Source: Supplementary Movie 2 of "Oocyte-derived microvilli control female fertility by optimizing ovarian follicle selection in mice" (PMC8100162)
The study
The authors label cell membranes in mouse ovarian follicles to find which cells make the fine projections that cross the zona pellucida, the glycoprotein coat between the oocyte and its granulosa cells. They then ask what the oocyte's own projections, called Oo-Mvi, do in follicle development.

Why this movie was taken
It is part of the basic description of Oo-Mvi in live cells. A denuded, fully grown oocyte from an adult Gdf9-Cre;mTmG female is filmed, with no treatment. Cre in the oocyte switches on membrane-localised GFP, so the signal outlines oocyte membrane, including Oo-Mvi, which have a slender stalk and may carry a swollen tip the paper calls a vesicle. Spinning-disc confocal, 37 °C, 5% CO2, z-slices 0.5 µm apart, projected. One panel, black and white; the frames show bright signal on black. The printed clock runs from 0 to 50 min; the methods give a typical interval of 10 min, but the interval here is unsure. Scale bar 10 µm.

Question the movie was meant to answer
What, if anything, do the microvilli on a living oocyte do over 50 min?

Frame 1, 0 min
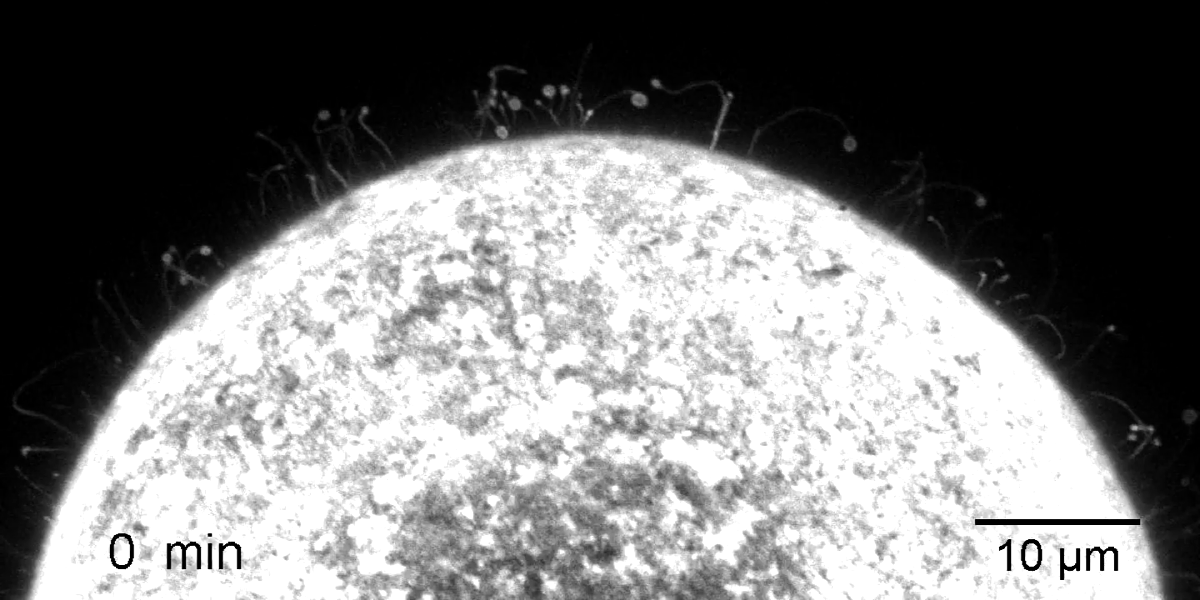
This fully grown oocyte still carries a fringe of its own microvilli, even though the granulosa cells that normally surround it have been stripped away. In the follicle, the two cell types meet across the zona pellucida, where granulosa cells send in transzonal projections and the oocyte extends Oo-Mvi. Microvilli in other cells are held up by bundled actin, and here such a core probably supports each stalk, increasing the membrane available for receptors and signalling. Because Cre acts only in the oocyte, membrane GFP identifies these processes as oocyte-derived; the zona they occupy is unlabelled.

The Oo-Mvi are already diverse at time zero. Some are short and fairly straight, while others arc or bend sharply and reach several micrometres from the surface. Many end in a swelling, and the larger swellings, about 1 µm across, show a bright rim around a dimmer centre, as expected of a membrane-bounded vesicle. On the right flank, one curved stalk leads to a cluster of small bright swellings, though projection could superimpose neighbours. Nearby round bodies lack a clear stalk; they may be detached, or their stalks may be too faint to see.

One frame cannot show whether these forms are stable. The movie will test whether stalks grow, retract or bend, and whether vesicles form, move or separate.

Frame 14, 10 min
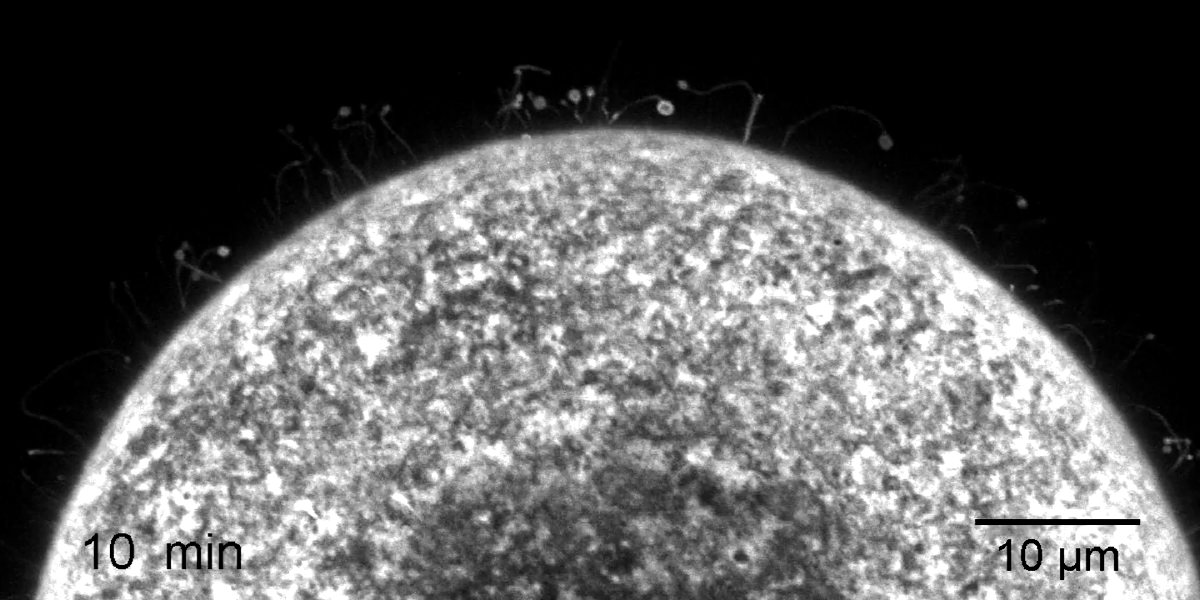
The oocyte probably swells or flattens over these 10 minutes and carries its Oo-Mvi with it. The whole cell drifts sideways by roughly 1.5 µm, but beyond that drift the microvillar tips end about 2.7% farther apart, and membrane patches inside the cell spread by about 2%. Inner patches and outer tips spreading together fit a larger or flatter cell; rotation or a shift in the imaged depth would not move the same structures apart this way.

The surface also gains on some tips. At the top it closes by about 0.4 to 0.7 µm and covers a rimmed vesicle that sat just above it, leaving only a small bump; on the right flank, short stalks show only their outer parts. Elsewhere the gap hardly changes, so the approach is uneven, and shorter visible stalks do not establish retraction.

The Oo-Mvi keep recognisable shapes: the long, bent stalk near the top and the branching cluster on the right flank both persist with their swellings, so these forms are not momentary. One large vesicle, on the arched stalk near the top, dips about 0.4 µm toward the surface relative to its neighbour and looks about 40% brighter at unchanged size, while most others hold steady or dim. It may have moved nearer the imaged depth, or gained membrane. I see no vesicle form or leave; the round body at far right has probably drifted out of view.

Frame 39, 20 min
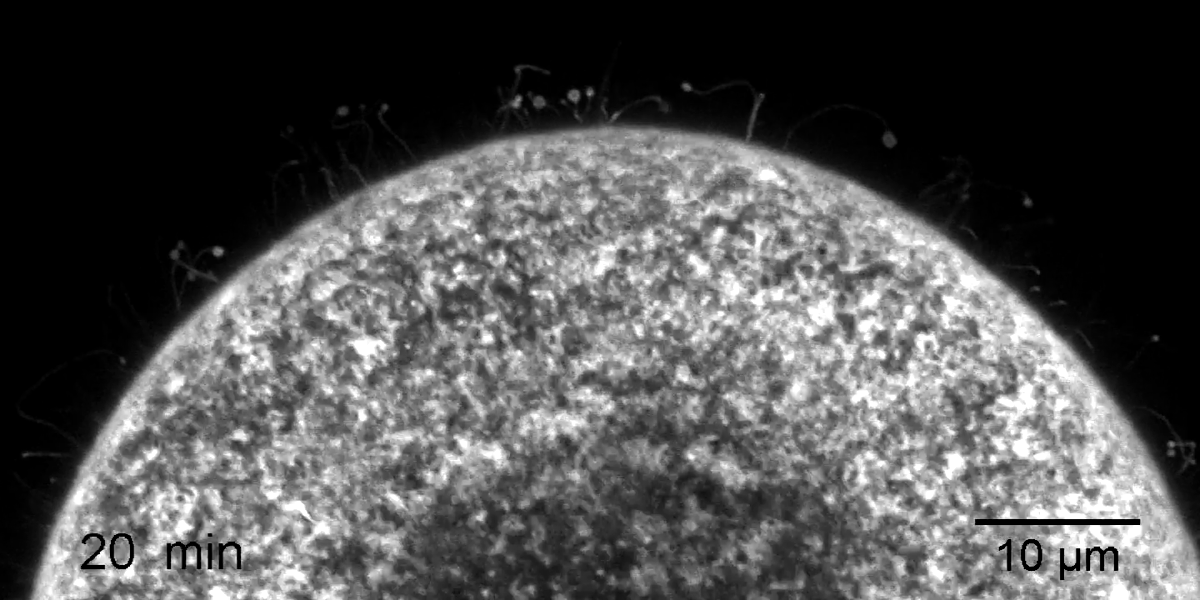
One Oo-Mvi loses its tip vesicle while its stalk survives. Near the top of the oocyte, the large rimmed vesicle on an arched stalk has collapsed by 20 min: the arch is still there and bends down at its end into a dim, rimless smear about half a micrometre wide, with roughly a sixth of the GFP signal the vesicle had at 10 min. Neighbouring vesicles lose far less signal, so a general shift in depth or bleaching cannot explain it. A shrunken remnant still joined to the stalk fits rupture or drainage better than a whole vesicle pinching off, although partial shedding, or that tip tilting out of the imaged depth, remains possible. The authors show this same stalk in a companion movie as an example of head-vesicle breakdown. I see no freed vesicle nearby, so release of its contents or membrane is not shown.

The other long stalks and the right-flank cluster keep their shapes, so this loss is local. Processes on both flanks shift outward by about 0.3 µm, and inner membrane patches spread by the same 1% as the tips. Slight swelling or flattening of the oocyte therefore continues, more slowly than before. The fainter stalks could reflect bleaching or depth and are not evidence of retraction.

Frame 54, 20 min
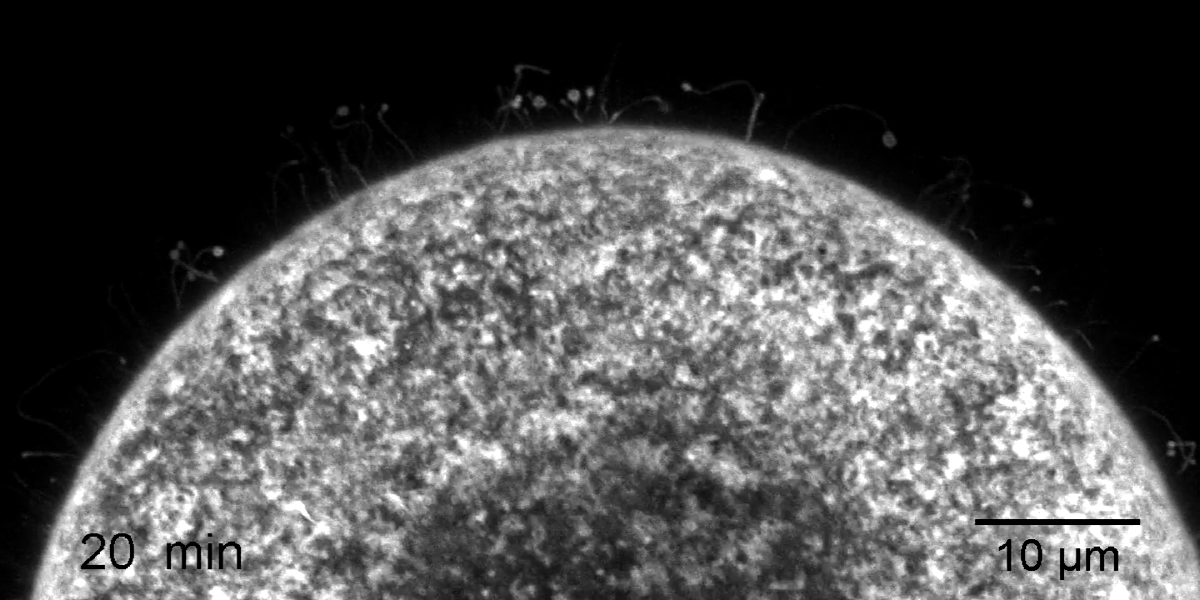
The oocyte and its Oo-Mvi show no change here because the clock still reads 20 min and every stalk, tip vesicle and patch of internal membrane keeps its place. This is the same time point held on screen, so it says nothing about how stable the Oo-Mvi are. The dim remnant at the end of the arched stalk is therefore not shown to persist; it is the same observation seen twice. Nor can this view tell us whether that vesicle ruptured, drained back into its stalk, was partly shed or tilted out of the imaged depth. The next time point can test that: a rimmed vesicle on the same tip would favour movement in depth or refilling, while loss of the remnant too would fit lasting breakdown.

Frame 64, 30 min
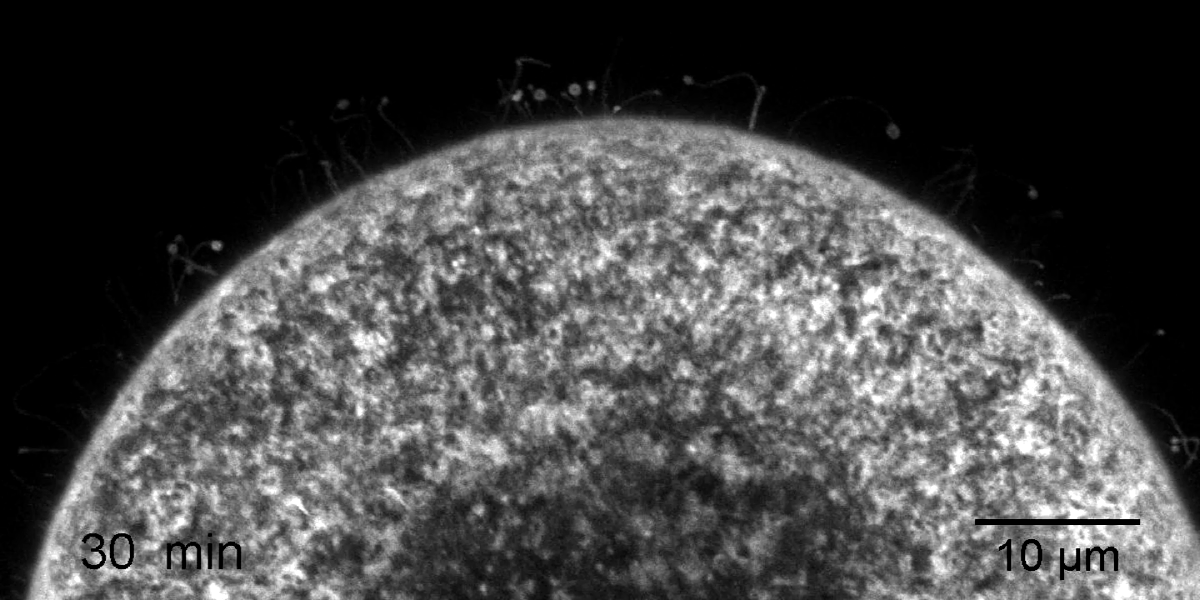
The arched Oo-Mvi completes the loss of its tip vesicle. The dim remnant at its end has gone, and the stalk now ends in a bare, narrow tip, without the downward hook. A brief excursion in depth or rapid refilling is therefore less likely, though whether the last membrane drained into the stalk or was shed remains open. The other large tip vesicles, including the one on the long arch to its right, stay attached, so loss is uncommon on this timescale.

Beside it, a short, kinked stalk can no longer be made out, and the lower half of the long leaning process next to it now looks more upright. The two overlap in projection, so a stalk may have moved or retracted, or one may simply have left the imaged depth.

The whole oocyte drifts by about 0.4 µm, carrying margin, tips and internal membranes the same way. After that shared drift, the tips and the inner patches are each still about 0.8% farther apart, which supports continued, slower swelling or flattening. The stalks are being carried by the cell rather than growing. A GFP-poor cleft inside the right half is deeper and more continuous, probably through organelle movement or a depth change. The fading of thin stalks goes with a generally dimmer signal and does not show retraction.

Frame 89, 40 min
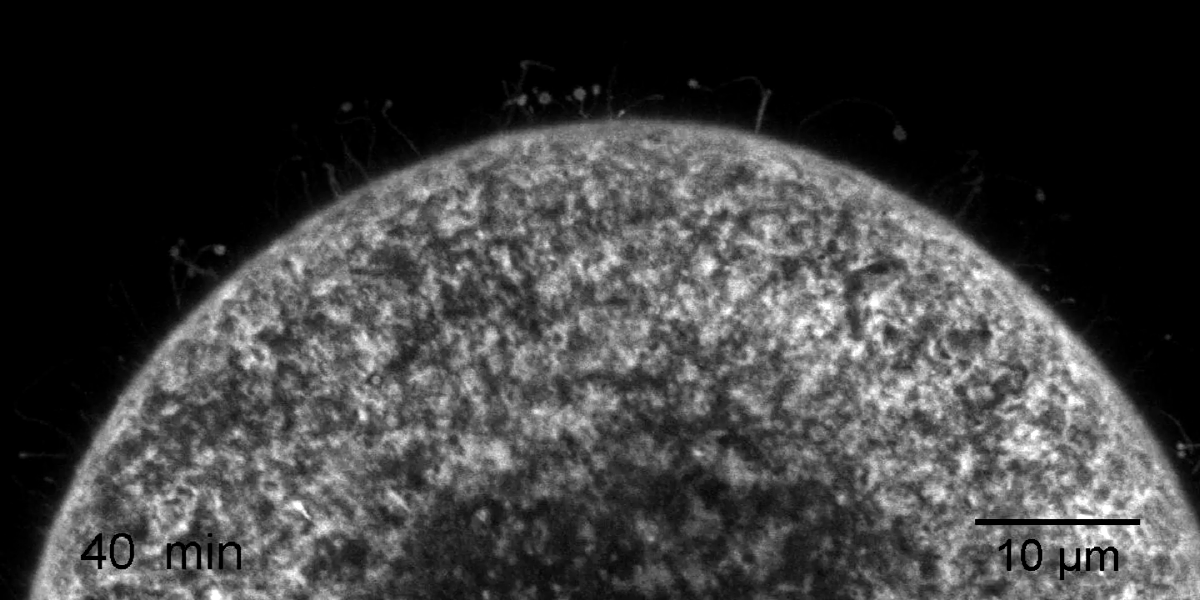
The oocyte and its Oo-Mvi mostly move together over these 10 minutes. Almost every tip shifts the same way, and the left flank and top move slightly inward as the right flank moves outward, by 0.2 to 0.5 µm, so most of the movement is drift of the whole cell. Within that drift the cell still spreads a little: the right flank moves farther than the left, leaving the tips about 0.6% farther apart and the inner membrane patches about 0.8%. The swelling or flattening is therefore slowing, not finished.

Relative to the cell, the long stalks, bends and tip vesicles keep their arrangement. The arched stalk still ends bare, with no sign of refilling, so the loss of its vesicle has now lasted through two further time points. A small bright tip on the right flank keeps pace with its neighbours, and a faint piece of stalk still lies between it and the surface, so it is probably the end of a dimming Oo-Mvi and not a free body.

The internal membranes also keep their pattern. The GFP-poor clefts on the right stay in place and are only slightly sharper, so I see no large movement of organelles here. Softer vesicle rims likely reflect focus, not altered vesicles.

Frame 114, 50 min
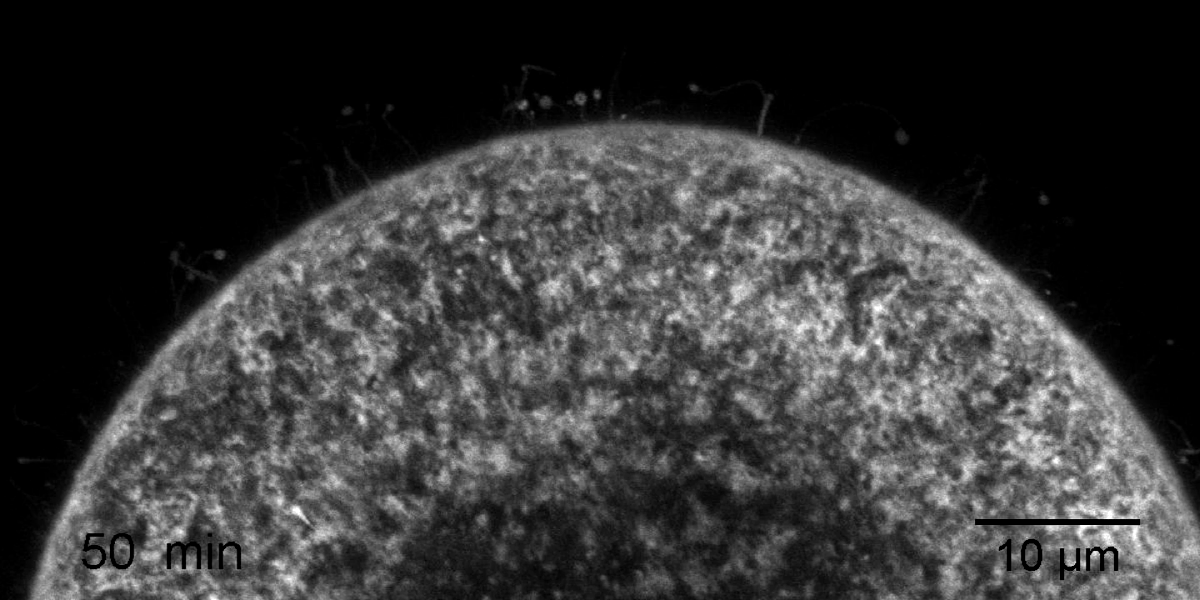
The oocyte ends the 50 minutes with most of its Oo-Mvi in place, so these are persistent structures in which small movements outnumber gain or loss. The margin, tip vesicles and internal membranes all move inward at the top by about 0.2 to 0.3 µm, mainly whole-cell drift. The right flank moves outward slightly more than the left, leaving the tips only about 0.3% farther apart, so the swelling or flattening has nearly stopped.

The long leaning process beside the rimmed vesicles near the top is still there, with its tip in almost the same place relative to its neighbours, and I see no clear bending of it in this interval. The arched stalk is faint, but its outer half and a bright bead near its base can still be found, and no vesicle has returned to its tip. That favours lasting loss, by an unproven route.

The internal clefts keep their shape and depth, and the membrane patches around them match those of 10 minutes earlier, so the cytoplasm is as settled as the surface. Ten-minute sampling could miss rapid bending or brief retraction.

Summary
This oocyte carries its own microvilli after its granulosa cells have been removed, so the processes do not need continued contact with those cells, at least over 50 minutes. Each Oo-Mvi is a membrane tube, probably with an actin core, and many end in a vesicle up to about 1 µm wide. Most long stalks, bends and tip vesicles at 0 min can still be recognised at 50 min, though fainter. Between 10 and 20 min one large vesicle on an arched stalk near the top collapses to a dim remnant; by 30 min the remnant has gone too, and the bare stalk can still be found, faintly, at 50 min. Meanwhile the cell spreads: the same tips lie about 4% farther apart at 20 min than at 0 min, and about 1.6% farther again by 50 min, each 10-minute step smaller than the last. Membrane patches inside the cell spread by similar amounts, so this is probably swelling or flattening of the whole oocyte, on top of drift. The second 20 min frame repeats the first.

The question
The movie answers it partly. Living Oo-Mvi mostly persist: matching stalks and vesicles at every time point show this well. They are not completely static, because one tip vesicle breaks down while its neighbours stay, and a short kinked stalk beside a long leaning one is no longer visible by 30 min. I saw no convincing growth, retraction or new vesicle, and no freed vesicle, so release is not shown. Shorter or fainter stalks are weak evidence, because signal dims and the oocyte margin advances over some bases. A single oocyte, viewed as a projection every 10 min, cannot exclude rapid bending or brief retraction.

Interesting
1. A vesicle can be lost without its stalk, and here it passes through a shrunken remnant with about a sixth of its earlier signal. The authors show the same stalk in a companion movie as vesicle breakdown. I am confident of the loss and less sure of the route: rupture and drainage fit the remnant better than whole-vesicle shedding. The vesicle looked brighter 10 minutes earlier, which may be focus or a real prelude. Imaging full z-stacks every few seconds, with a second marker inside the vesicle, would separate these.

2. The oocyte spreads by about 5%, fastest at first, as if settling into a new condition. In earlier work, mouse oocytes before the ovulatory signal could not control their own volume, and attachment to the zona set their size (PMC5429605). Transfer to a new medium could therefore make such a cell swell, while settling on the dish could flatten it. The surface also gains about 0.6 µm on the tips at the top by 20 min, but not everywhere. I am confident of the spreading, less of the cause. Label the zona, measure volume in three dimensions and vary osmolarity.

3. A GFP-poor region deep in the cell persists throughout. It is probably the germinal vesicle (the oocyte nucleus), which would mean that meiosis has not visibly resumed. My confidence is low to moderate. A DNA or lamin label would test it, and longer filming with and without a meiotic inhibitor would show whether Oo-Mvi change at nuclear breakdown.

